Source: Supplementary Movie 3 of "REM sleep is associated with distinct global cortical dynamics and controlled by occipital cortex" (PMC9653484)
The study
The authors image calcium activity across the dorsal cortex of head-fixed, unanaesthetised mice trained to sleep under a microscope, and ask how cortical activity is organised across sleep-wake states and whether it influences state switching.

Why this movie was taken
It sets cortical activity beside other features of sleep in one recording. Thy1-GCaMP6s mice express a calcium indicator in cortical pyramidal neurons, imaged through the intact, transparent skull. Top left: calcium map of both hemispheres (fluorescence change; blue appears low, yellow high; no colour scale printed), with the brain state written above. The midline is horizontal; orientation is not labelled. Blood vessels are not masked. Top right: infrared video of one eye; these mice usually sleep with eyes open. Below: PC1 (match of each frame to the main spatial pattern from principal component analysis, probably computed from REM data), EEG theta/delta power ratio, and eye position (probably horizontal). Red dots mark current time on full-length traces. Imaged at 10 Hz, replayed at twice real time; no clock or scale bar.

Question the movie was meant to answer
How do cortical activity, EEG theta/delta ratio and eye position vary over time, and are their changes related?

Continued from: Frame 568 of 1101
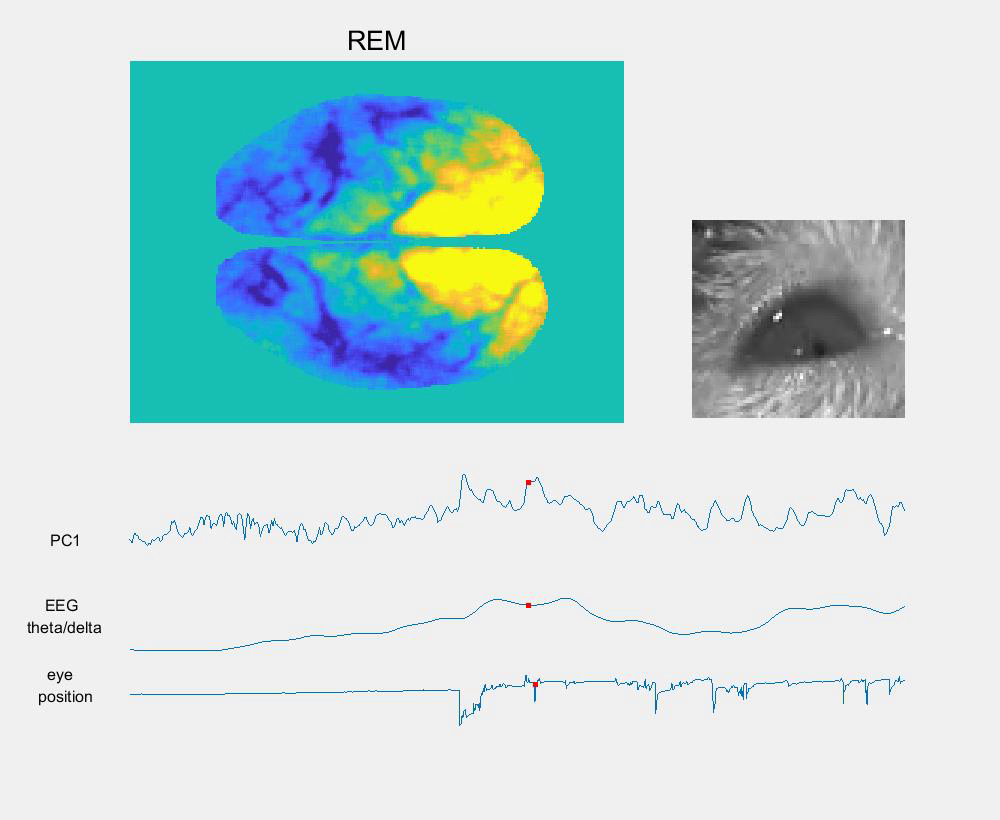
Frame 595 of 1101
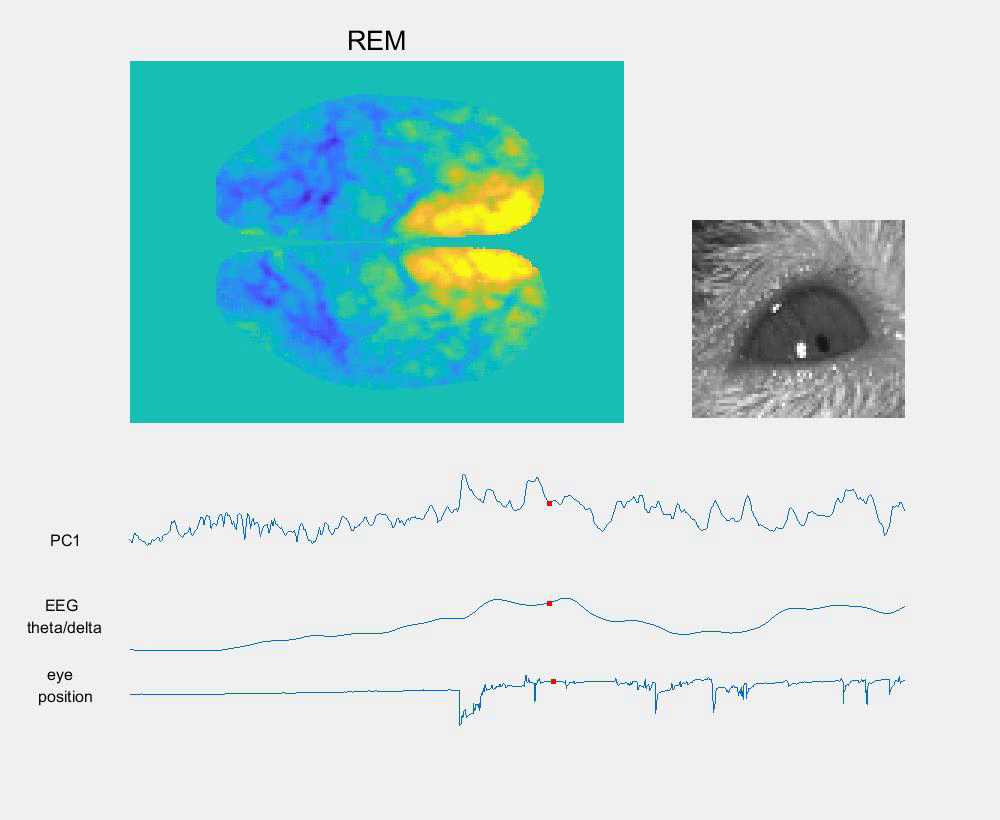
The REM cortex holds its second surge for about 2 s, then lets it collapse back onto a retrosplenial core. After another brief lid and face movement the eyelid reopens and the eye settles within about half a second, with only a small further shift, yet posterior pyramidal neurons stay intensely active and PC1 even rises to a second, slightly higher peak than the first in this surge. A renewed rise cannot be GCaMP6s decay, so these cells probably keep firing through recurrent or thalamic drive that outlasts any brief input linked to the movements.

The surge then unwinds over about a second. The probable visual areas fade most, while retrosplenial cortex stays strong, as after the first surge. The probable parietal or somatosensory patch grows briefly in one hemisphere as the fall begins, then fades, so neighbouring areas follow their own timing. Frontal and lateral cortex recovers as the posterior signal falls, as expected when each area is measured against the cortical mean. The vessels stay about as dark relative to their surroundings, so blood volume has probably not yet eased.

PC1 drops while theta/delta edges upward, again uncoupled on this timescale.

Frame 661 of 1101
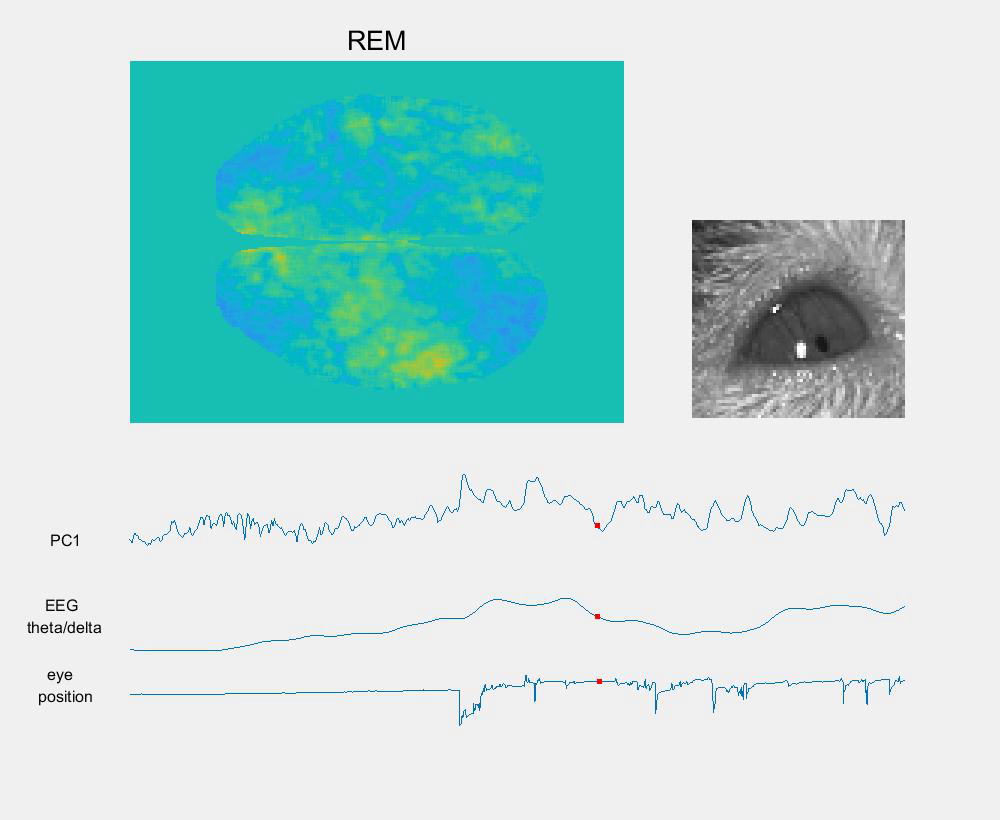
The REM cortex recruits posterior areas a third time, then loses its retrosplenial dominance for the first time since that core became sustained. Over about 3 s, posteromedial pyramidal neurons strengthen on both sides and activity spreads laterally, probably into visual cortex. The spread retreats sooner in one hemisphere, which briefly regains some lateral activity. The core then fades to the cortical average within the final second, leaving weak medial frontal activity and a one-sided lateral patch, perhaps somatosensory or auditory cortex. REM therefore does not need retrosplenial cortex to lead the rest of the cortex at every moment, though the map cannot show that its firing stopped.

Frontal cortex recovers as posterior signal falls, mainly because the map is relative to the cortical mean, so competition between networks need not be the cause.

PC1 makes a small rise, then drops to a level seen in NREM. Theta/delta also crests and falls, their clearest shared decline so far, perhaps reflecting a weaker REM drive. Only a tiny eye movement precedes the lateral spread, and the eye is steady during the collapse. The pupil stays small, giving no sign of waking.

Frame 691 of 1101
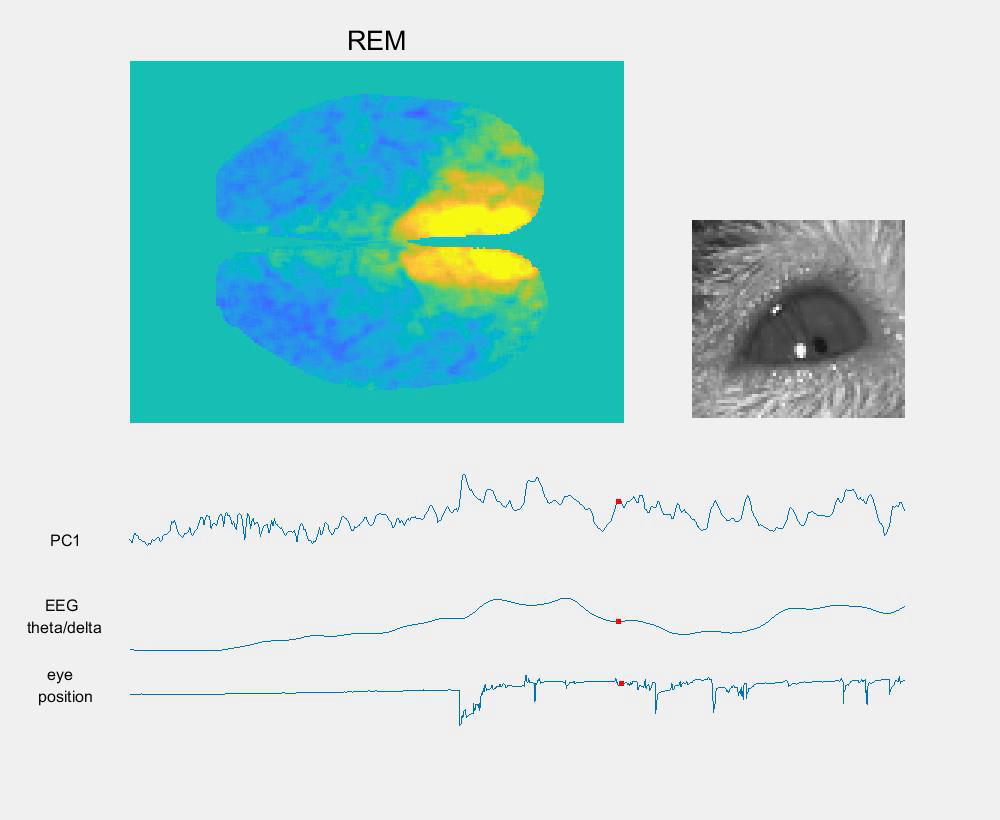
The REM cortex restores its retrosplenial core about 3 s after losing it, so the collapse was a pause within REM. For about 1.5 s posterior cortex stays at or below average while the one-sided lateral activity gains a weaker partner in the other hemisphere, and both sides form bands reaching toward the midline, probably across somatosensory cortex. Posteromedial pyramidal neurons then brighten faintly on both sides, slightly ahead in one hemisphere, and become intense over the last second. Activity spreads only moderately toward probable visual cortex, further on one side, so retrosplenial recruitment can outstrip that of its neighbours.

Frontal and lateral signal drops as the posterior signal peaks, as in earlier surges.

PC1 bottoms out and climbs, while theta/delta slips further and levels off. This weakens my suggestion that their shared decline meant weaker REM drive. The lid narrows and the eye shifts slightly as the rise steepens, but faint retrosplenial activity came first, so the movement probably did not start it, although the main rise follows it within a second.

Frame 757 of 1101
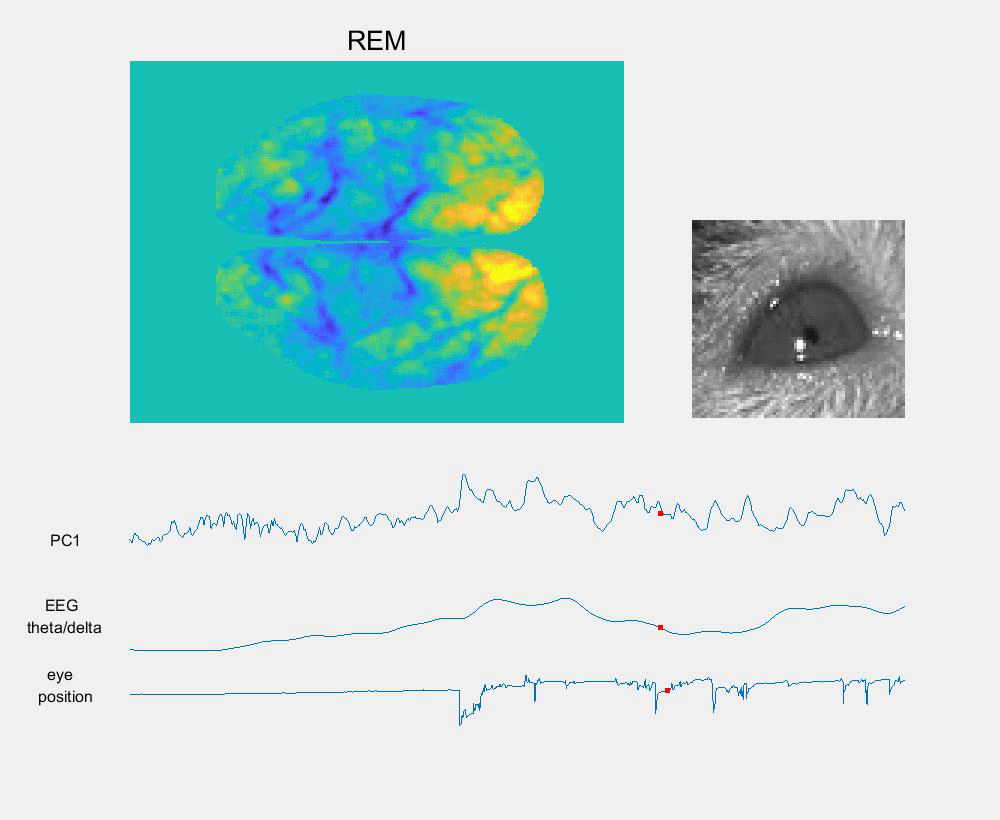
The REM cortex renews its posterior surge, then loosens into a patchier pattern over about 6.5 s. Retrosplenial pyramidal neurons stay strongly active, probable visual cortex joins, more strongly in one hemisphere, and posterior activity peaks on both sides as the eyelid and face shift. Within about a second, frontal and central patches recover and visual activity breaks up. By the end, the front of the retrosplenial core has dimmed, leaving the most caudal cortex strongest.

The largest eye movement of this interval comes after that peak, while posterior signal is fading. About a second later posterior cortex rises again, mainly in probable visual areas, and PC1 partly recovers. This fits a link between phasic eye movement and posterior activity, but the response is smaller than after earlier jumps, so movement size does not set surge strength. Shared but variable brainstem drive remains possible.

Branching vessels become their darkest so far relative to nearby tissue, and stay so after frontal tissue recovers, probably because the blood-volume response outlasts the neuronal peak. Theta/delta holds, then drifts down without following PC1's individual peaks.

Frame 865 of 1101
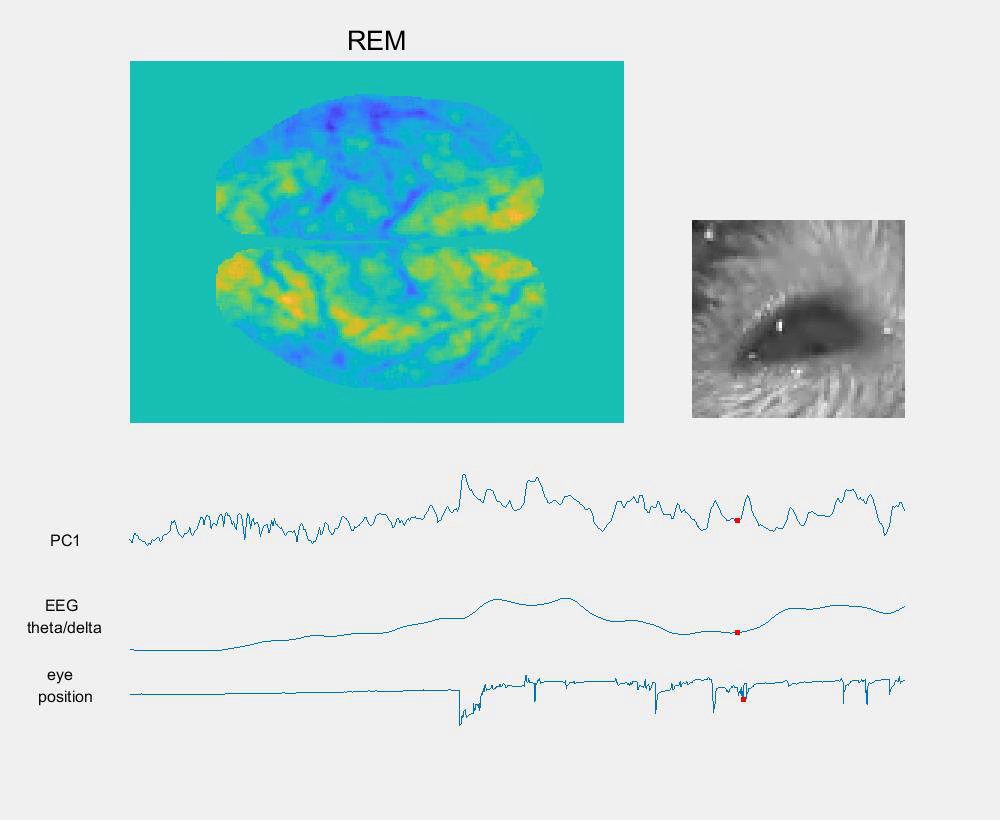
The REM cortex goes through a second pause and restart, then enters a facial twitch with a very different activity pattern. About a second after a lid narrowing, retrosplenial pyramidal neurons fire strongly, then share activity with the frontal pole. Over the next 3 s or so posterior cortex sinks to the cortical average on both sides, leaving weak frontal and central activity. By 2 s later the retrosplenial core is intense again, while lateral cortex is low, so collapse and rebuilding look like a recurring feature of this REM episode. Lateral cortex does not lead this restart as it did the earlier one.

PC1 follows the trough and peak. A large eye jump falls early in this rise, within a few tenths of a second of its start. The surge then shrinks to caudal patches.

Now the eyelid narrows sharply and the face shifts during a burst of eye movements, yet posterior activity is only moderate. Instead one hemisphere activates frontal motor and central, probably somatosensory, cortex. Motor drive or sensory feedback from the twitch could explain this, although tissue movement may contribute. Theta/delta stays nearly flat, missing both surge and twitch.

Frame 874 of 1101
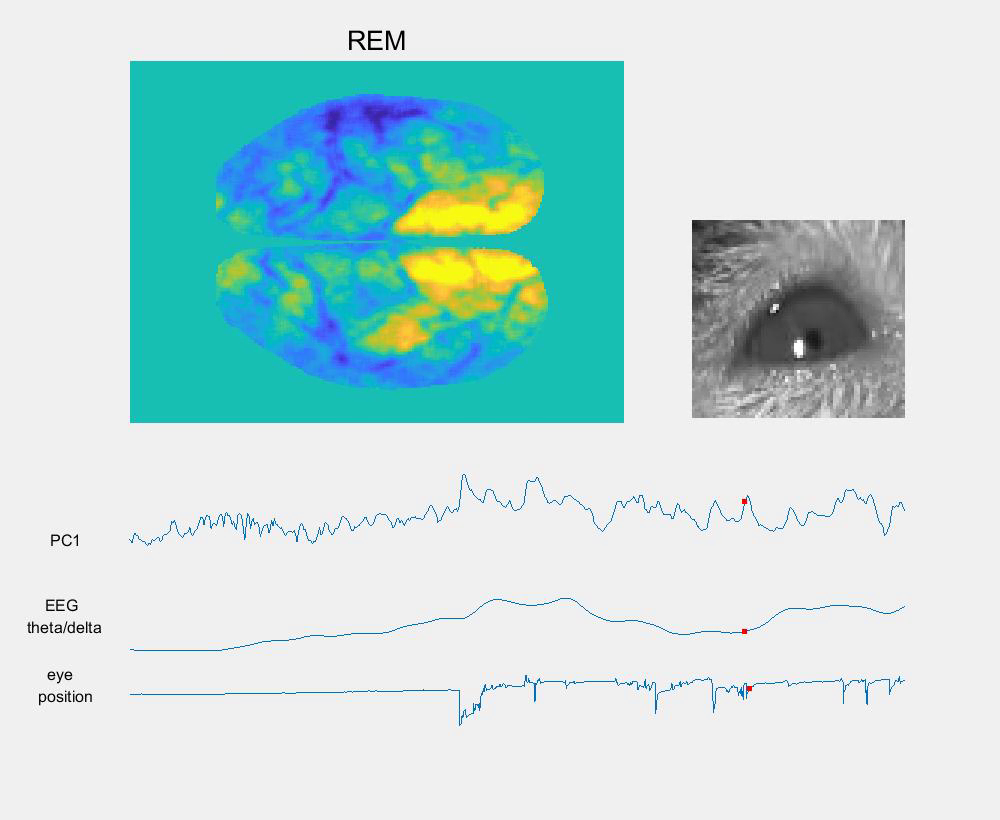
The REM cortex converts the twitch-associated pattern into a retrosplenial surge within about 0.9 s, so the moderate posterior signal I set apart from a surge was its lead-in. The eyelid reopens within about 0.2 s while the cortical pattern barely changes. Posteromedial pyramidal neurons then brighten steadily on both sides and become intense, as the one-sided frontal motor activity fades. Lateral spread toward probable visual cortex is limited, which argues against light through the reopened lid as the main trigger; brainstem drive shared with the twitch remains plausible.

The one-sided central activity fades at its front but strengthens caudally into a compact patch, perhaps whisker somatosensory cortex. Its growth after the lid reopens makes tissue movement a poor explanation and would fit sensory feedback or local drive, though the whiskers are not filmed.

PC1 climbs almost to its local peak as the eye's burst subsides. Theta/delta barely lifts, and the pupil stays small, giving no sign of waking.

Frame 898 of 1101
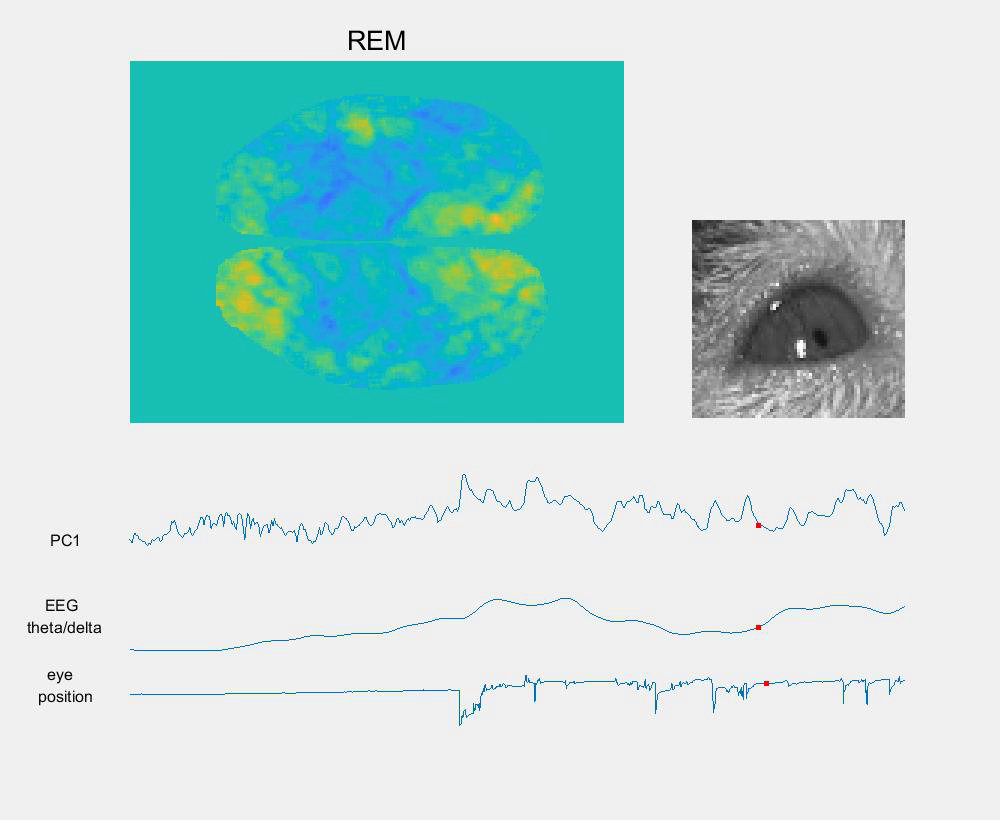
The REM cortex ends this retrosplenial surge and moves activity toward the frontal pole within 2.4 s, while the eye stays steady. Posteromedial signal peaks on both sides in the first 0.4 s, then fades over about 1.5 s. That is slow enough for GCaMP6s decay after firing drops. A small late recovery in one hemisphere hints that the caudal core still fires. The compact, possibly whisker-related patch goes early, so any twitch feedback was brief.

Frontal motor cortex strengthens as posterior signal falls, much more in the hemisphere active during the twitch. Lateral patches, perhaps sensory cortex, appear on both sides, but the later one outlasts its counterpart. Easing blood-volume effects or global-signal removal could lift frontal signal, but would not easily explain the asymmetry, so local firing probably contributes.

PC1 drops nearly to its trough while theta/delta starts rising, again in opposite directions. The surge can therefore end without a visible eye movement or an EEG sign of REM weakening, and the small pupil gives no sign of arousal.

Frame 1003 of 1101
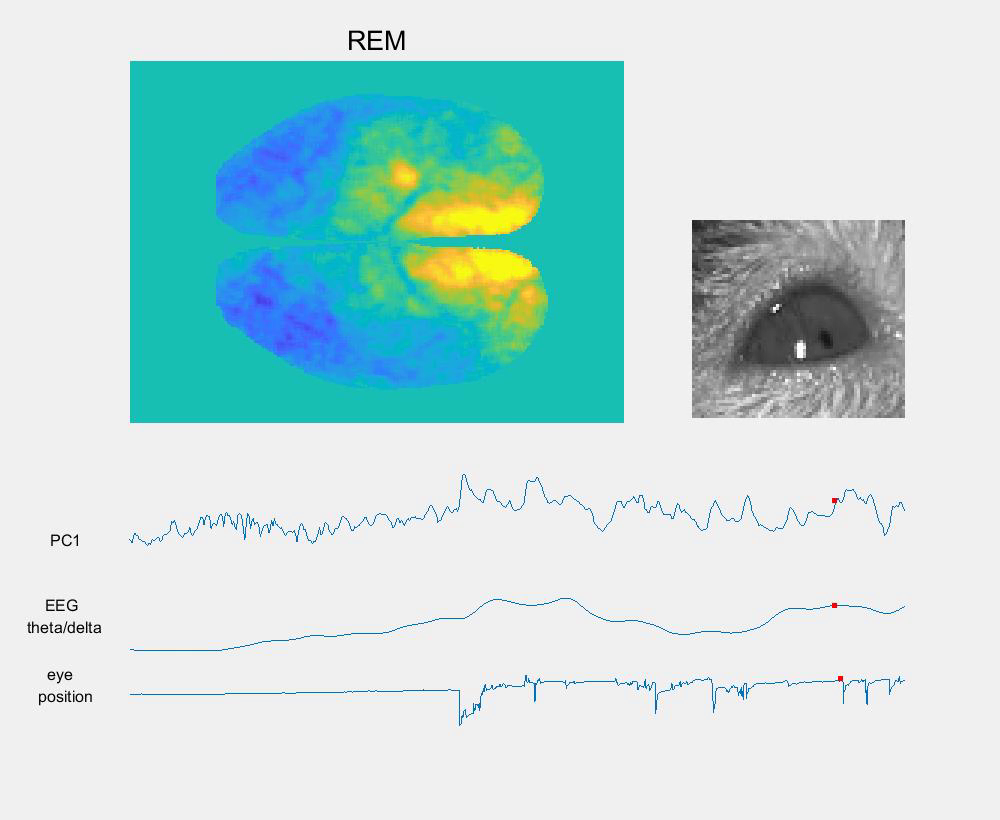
The REM cortex rebuilds a strong retrosplenial surge over about 10 s, in several attempts. The retrosplenial signal first fades further, so the small recovery I took as continued caudal firing did not last. A frontolateral band activates in the hemisphere opposite the one that led frontally. A small shift of the lid, face and eye then precedes the return of posterior activity by well under a second, which fits the earlier pairings, although a first faint rise may already have begun. This activity spreads further in one hemisphere and weakens again before both retrosplenial areas surge together with the eye steady. That rise shows a visible movement isn't always needed.

The core then eases slightly as paired patches just ahead, perhaps parietal or hindlimb somatosensory cortex, activate. One stays as a compact spot while the core becomes intense again and frontal signal falls, still with no large eye movement beforehand.

PC1 rises, sags and climbs with these episodes. Theta/delta makes most of its climb before the symmetric surge, then levels off, so REM EEG may set permissive conditions without timing each surge.

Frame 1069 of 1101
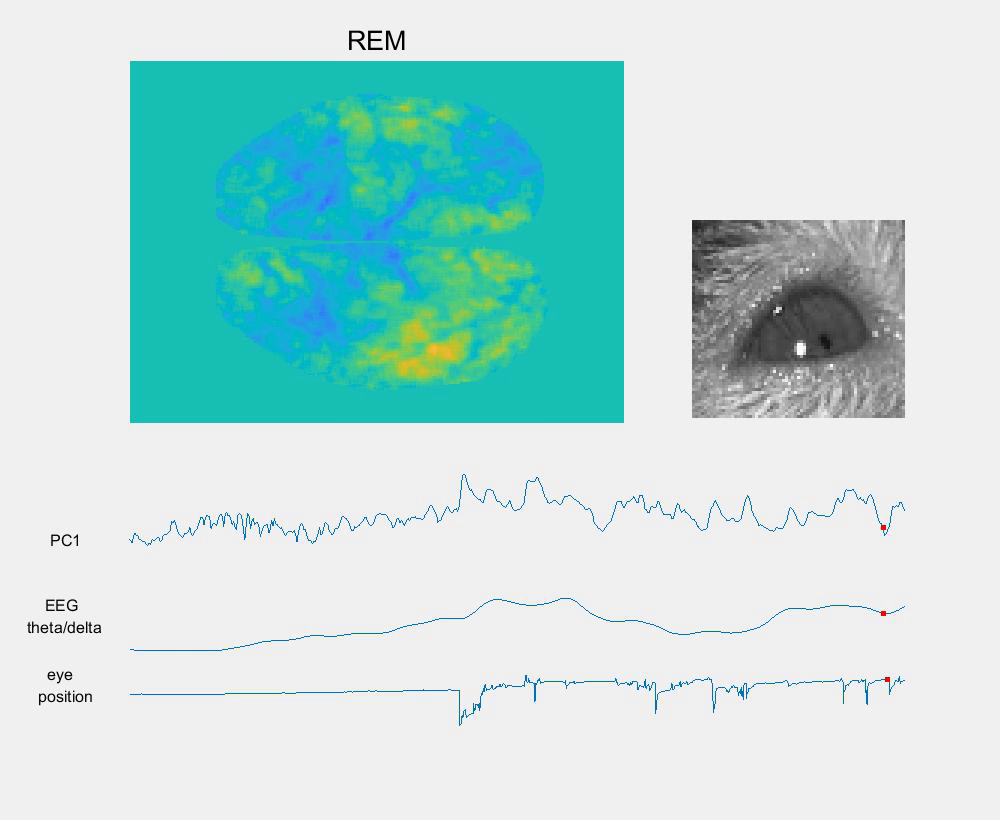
The REM cortex spreads its retrosplenial surge into one of its broadest posterior episodes, holds it for nearly 4 s, then drops it within about a second. The compact spot fades as activity extends laterally, probably into visual cortex, further in that hemisphere. An eye jump with a lid movement precedes the widest spread by about a second, but the core was already intense, so any shared brainstem drive probably widens the surge rather than starting it.

A second jump falls within the plateau. Retrosplenial signal first sags a little, then returns to its plateau level about a second later, a modest response beside earlier ones. The plateau outlasts GCaMP6s decay, so posterior neurons probably keep firing. Medial frontal signal partly recovers, and paired patches just ahead, probably parietal or somatosensory, rejoin before the collapse.

Now both cores are near the cortical average, leaving mainly one-sided lateral activity, perhaps somatosensory or auditory, opposite the hemisphere of the earlier spot. The eye and lid are nearly steady as this happens, so a twitch does not obviously cause the switch.

PC1 plunges while theta/delta dips only gently, as in an earlier pause. The small pupil gives no sign of waking.

